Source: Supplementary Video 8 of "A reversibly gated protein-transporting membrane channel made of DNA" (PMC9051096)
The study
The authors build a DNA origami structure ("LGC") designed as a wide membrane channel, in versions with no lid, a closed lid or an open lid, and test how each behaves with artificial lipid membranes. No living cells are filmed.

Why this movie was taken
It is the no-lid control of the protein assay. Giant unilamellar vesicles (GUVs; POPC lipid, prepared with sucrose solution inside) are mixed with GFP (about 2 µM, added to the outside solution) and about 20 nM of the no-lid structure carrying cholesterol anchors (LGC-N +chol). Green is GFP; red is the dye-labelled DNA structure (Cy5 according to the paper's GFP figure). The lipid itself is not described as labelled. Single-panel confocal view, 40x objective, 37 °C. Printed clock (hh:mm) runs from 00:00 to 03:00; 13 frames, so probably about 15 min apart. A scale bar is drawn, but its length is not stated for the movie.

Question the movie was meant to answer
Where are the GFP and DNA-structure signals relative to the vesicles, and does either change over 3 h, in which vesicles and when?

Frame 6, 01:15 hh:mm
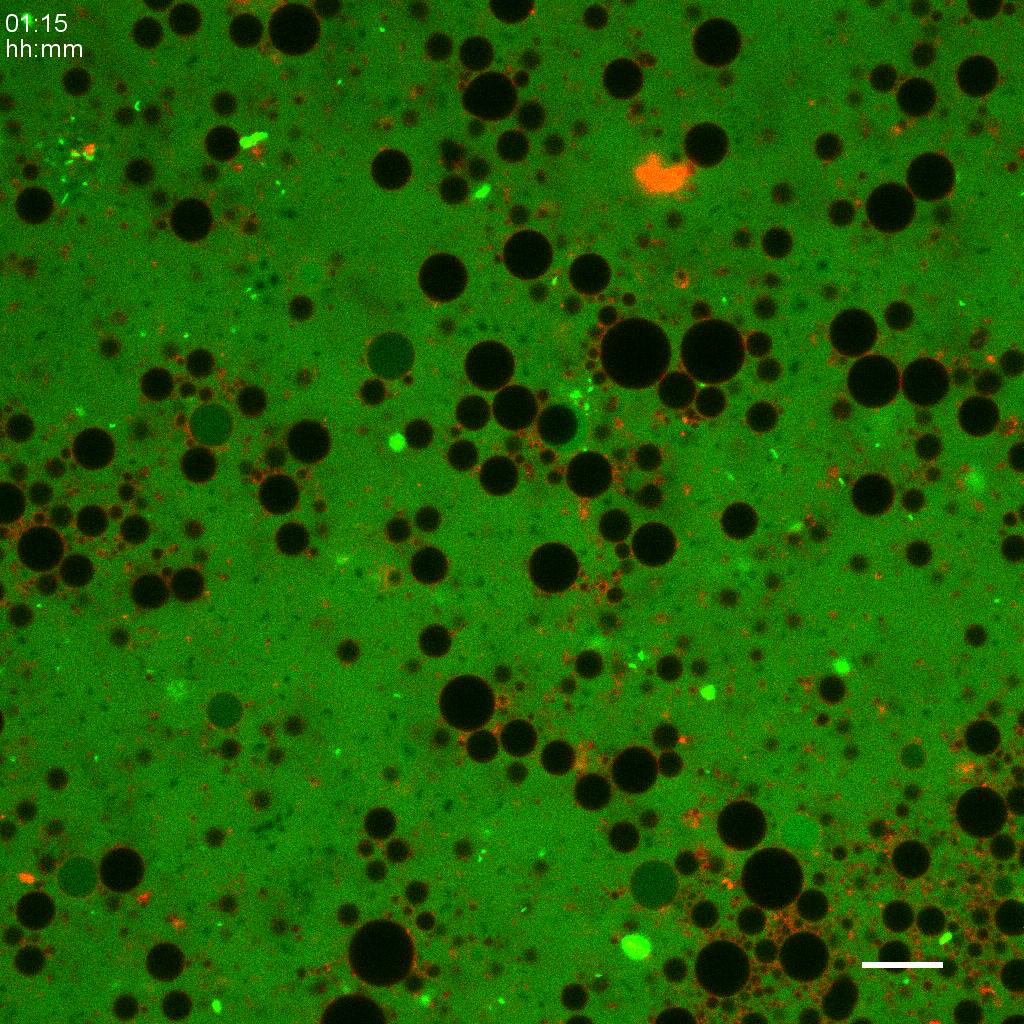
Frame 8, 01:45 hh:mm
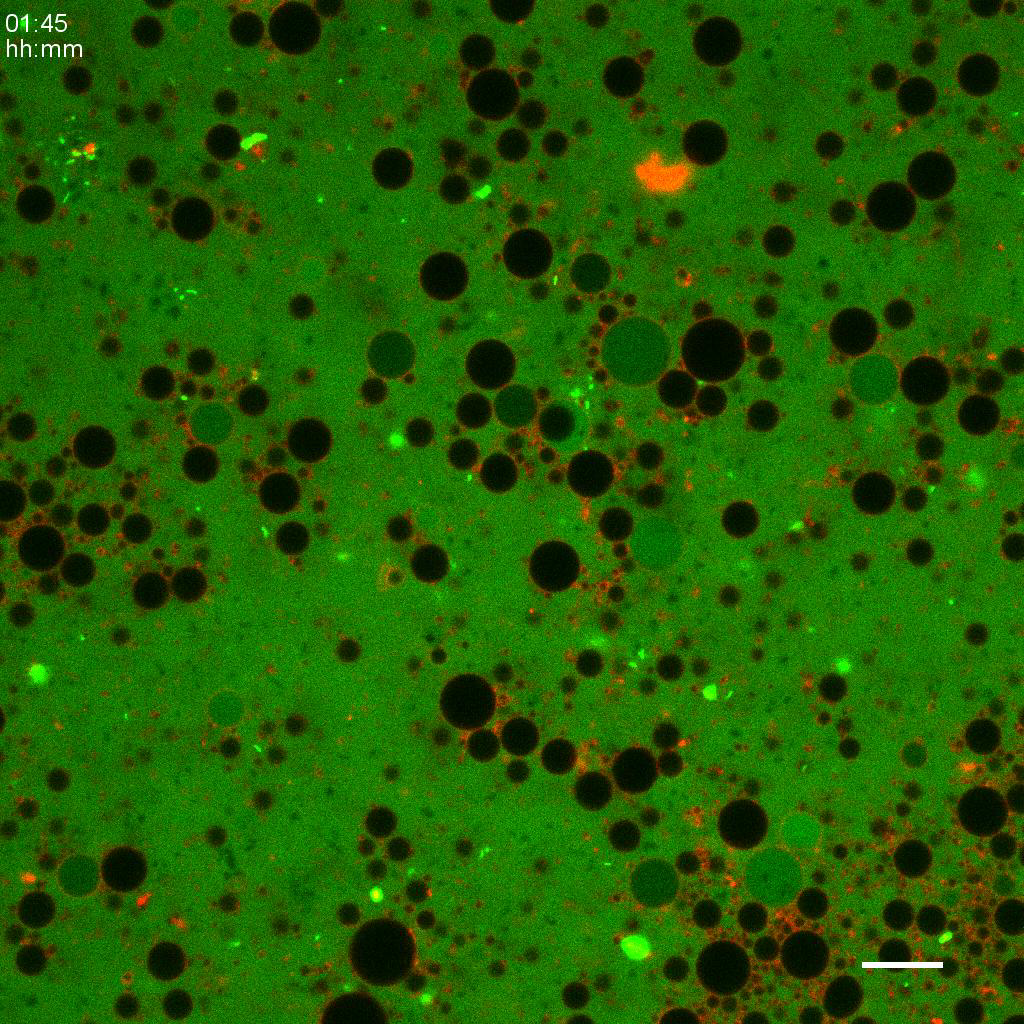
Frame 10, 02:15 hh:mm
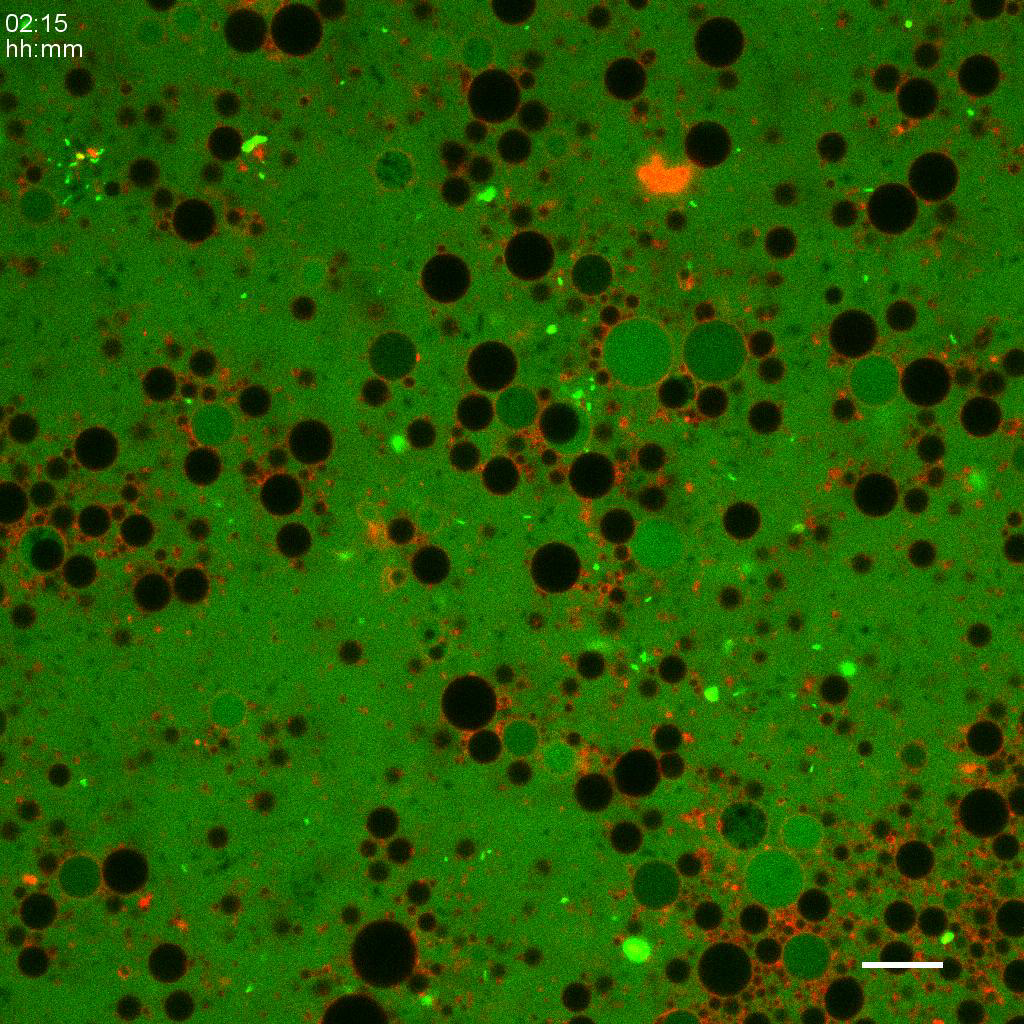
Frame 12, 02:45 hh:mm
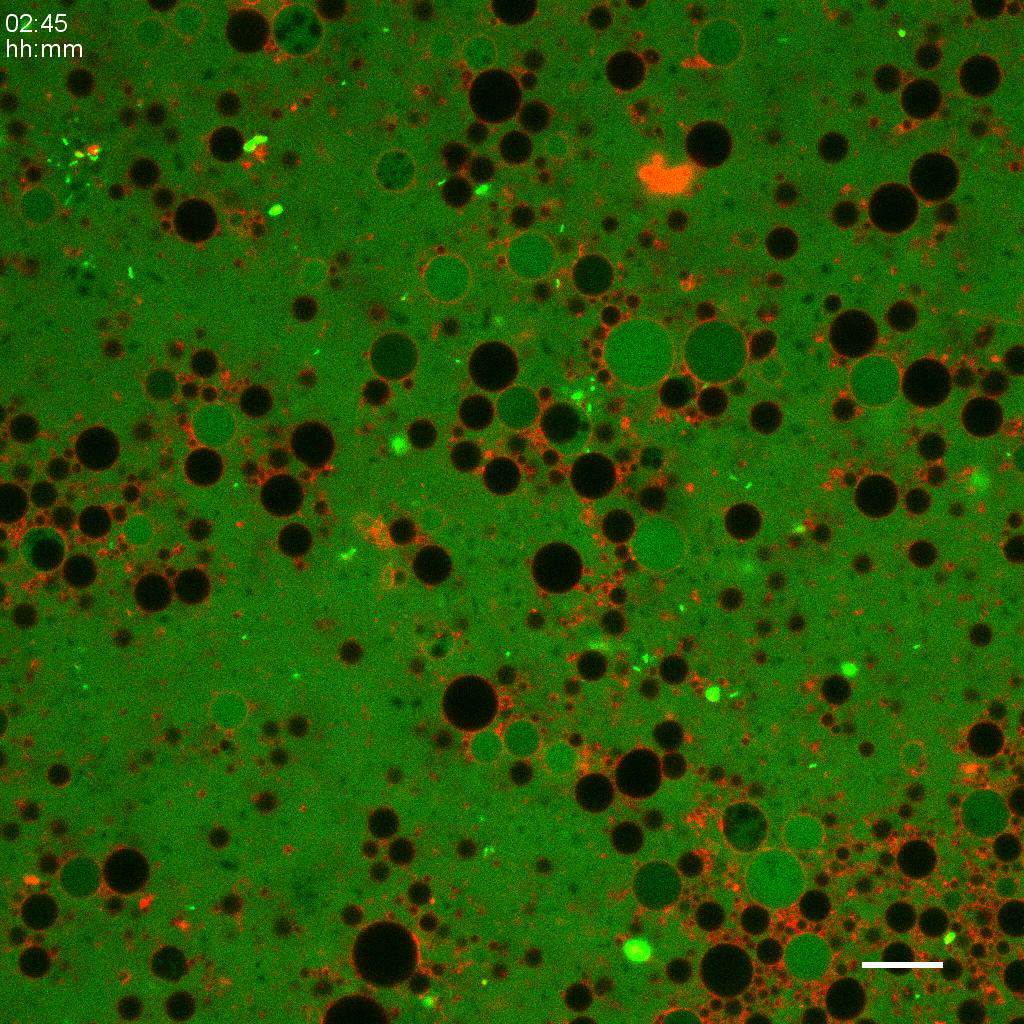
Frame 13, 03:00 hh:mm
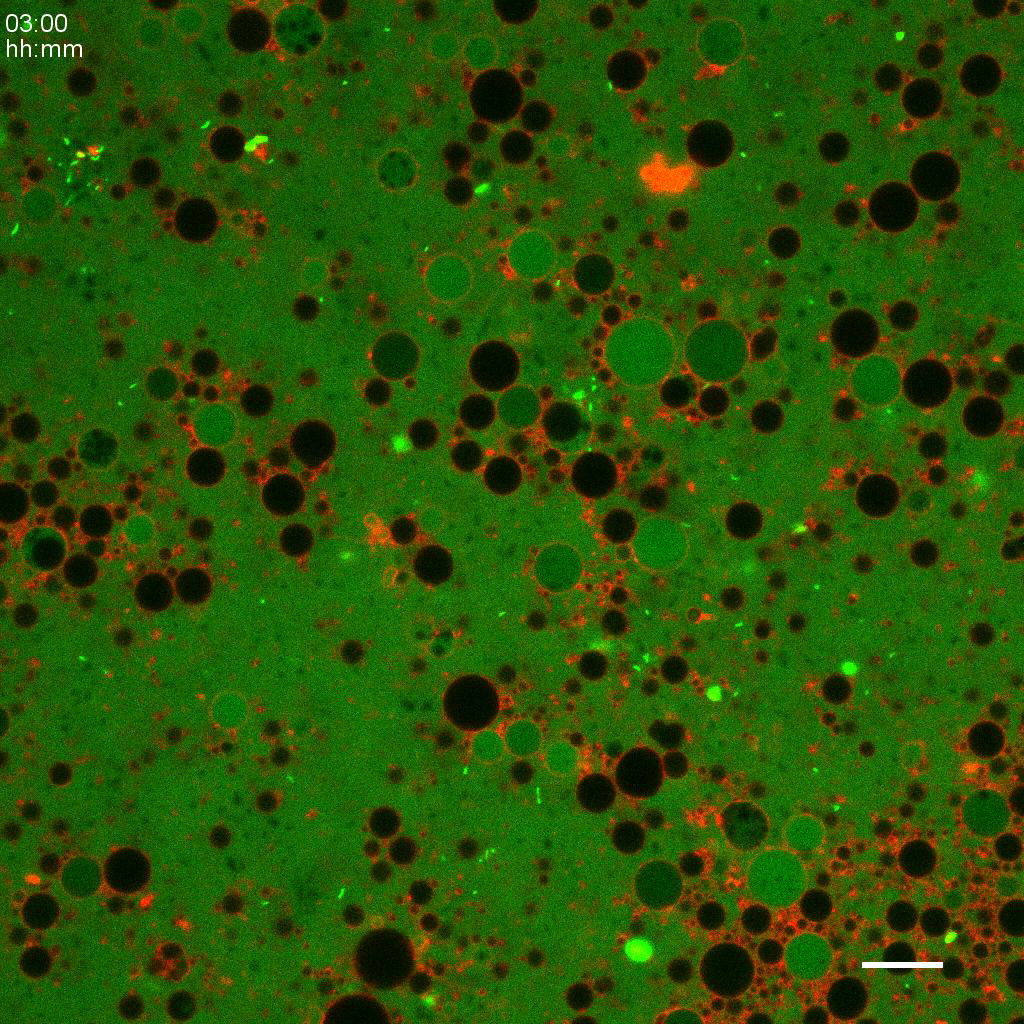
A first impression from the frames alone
GFP enters one vesicle in two separate steps. Frames: this lumen is about 37% filled at 01:45, unchanged at 02:00, and nearly 70% at 02:15, with an intact round outline. Inference: either one path closed and reopened, or a second independent opening occurred. That is the pattern expected of pore gating or repeated short defects, and it could separate these from a simple permanent channel. It rests on a single vesicle and 15-min sampling.

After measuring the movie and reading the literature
A vesicle fills with protein in two bursts
One of 28 scored artificial vesicles took up green protein in two separate bursts with sealed pauses between and after them; vesicles here also tend to shrink as protein enters, which hints at, but does not prove, short pressure-relieving openings instead of one permanently open channel.

What could not be tested comes first: there is no second-scale imaging, no swelling measurement in the control movies, and no movie of the no-stem plate with GFP. The mechanism below is inferred.

One vesicle did let GFP in twice. Its lumen is empty until 01:30, 38% full at 01:45, still 38% at 02:00, 71% at 02:15, then flat at 72-74%. Other plateaued vesicles vary by at most 0.027 per frame, so a step of 0.33 is not noise. Bath, empty vesicles and two part-filled neighbours hold level in the same frames, and the outline stays round.

It is 1 of 28 scored first fillings; 11 of the 28 stop below full and hold. A part-filled vesicle that holds its level has stopped exchanging GFP, which a permanently open wide channel should not allow (hand estimate). Second steps occur about as often per interval as first ones: 1 in 35 against 28 in 727 here, 2 in 22 against 43 in 791 in Video 10. Independent repeat openings suffice, but three events, one of them weak, give little power. One in Video 10 is a credible repeat. Videos 9, 11 and 12 hardly fill, so they cannot speak to second steps. Some vesicles fill gradually.

Size offers a clue. At first filling vesicles contract by a median 6% while unfilled ones do not (red edge, n=29 against 713 here, n=44 in Video 10), and the green edge gives 4.6% at 17 partial fillings. The target swelled 6% and shrank 8% at its first step; its second shrinkage, 2.5%, is within scatter. Against a burst: never-filled vesicles swell too (7.5% over the movie), one partial filler (#10) showed no contraction at filling and another was flat, the red contraction correlates weakly with step size (possible edge bias), and the authors' no-stem plate gave no dye influx. A pore that relieves pressure and then closes would look the same at 15-minute sampling. Transfer from the touching filled vesicle is unlikely but not excluded.

The paper scores influx by threshold and shows single-jump GFP traces (SI Fig. 13) and percentages (Fig. 5, SI Fig. 27); I found no second steps, resealing or contraction. The nearest paper I opened, PMC5036142, reports usually exponential influx through a smaller DNA pore. Swell-burst cycles are known (PMC4197780, abstract only). I call this a new case of a known kind.

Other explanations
1. Inserted DNA pore that closes or drops out and reopens, or a second pore inserting briefly (0.35). For: filling needs cholesterol, and the no-stem plate gives no dye influx; ring red rose more than typical at both steps (17 vs median 4; 10 vs 4), though bleed-through and contraction may add to this. Contraction does not exclude it: a pore also relieves pressure.

2. One permanently open channel (<0.05). Hand estimate, not computed by a tool, assuming GFP D about 90 um2/s, the authors' 416 nm2 x 10 nm pore, access resistance and about 0.31 um/px inferred from Video 6's bar: time constant about 1000 s, so a rise near 0.35 in the flat 15 min; measured <0.03.

3. GFP passing from the touching filled host vesicle (0.08). Host crescent falls 99 to 94 while the bath falls 110 to 107: no clear donor loss, but the host could refill. Outline and size show no fusion.

4. Focus or display artefact (<0.03): neighbours unchanged.

5. Slow filling caught mid-rise (<0.05): levels at 01:45 and 02:00 are equal. Other vesicles (#21, #40) do fill gradually, so not all entry is a brief burst.

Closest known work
Nearest opened: PMC5036142 (passages). Same assay with a smaller DNA pore: a lag, then usually exponential dye influx attributed to many channels. Left as new: partial plateaus, a second step after a pause, and contraction at filling.
PMC9051096 (source, opened): same movie; single-jump traces only.
PMC4197780 (abstract only): swell-burst cycles with transient pores in giant vesicles in a hypotonic bath. Same proposed mechanism without a DNA pore; it makes repeated openings unsurprising.
PMC12415194 (abstract only): transient peptide poration, graded or all-or-none leakage.
PMC8188222 (abstract only): resealing after electric or detergent pores.
PMC6906287 (abstract only): another large DNA pore.
PMC9280716 (abstract only): many single-vesicle peptide leakage records.

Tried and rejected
- Local percentile bath for the target alone: biased by crowded neighbours; replaced by a wider bath.
- #5 and #74 (main) and #83 (Video 10): nested or wandering outlines, excluded from event counts. #5 was not excluded from the radius tests, where it is one of two green fit failures (with #33); medians were used.
- Video 10 #32: mean dips because of a nested vesicle, so re-measured with upper percentiles.
- Main #13 and #36: two rises in adjacent frames, not counted because no pause separates them.
- Ring-red jump as proof of new binding: inconsistent (median z 0.7, range -3.6 to 3.4).
- Green radius test in Video 10 stopped on an error; the red result there stands alone.
- #10's green radius dropped one frame before it filled, against a strict link of contraction to filling, or a measurement slip.
- Filling-time estimate not reached; done by hand.

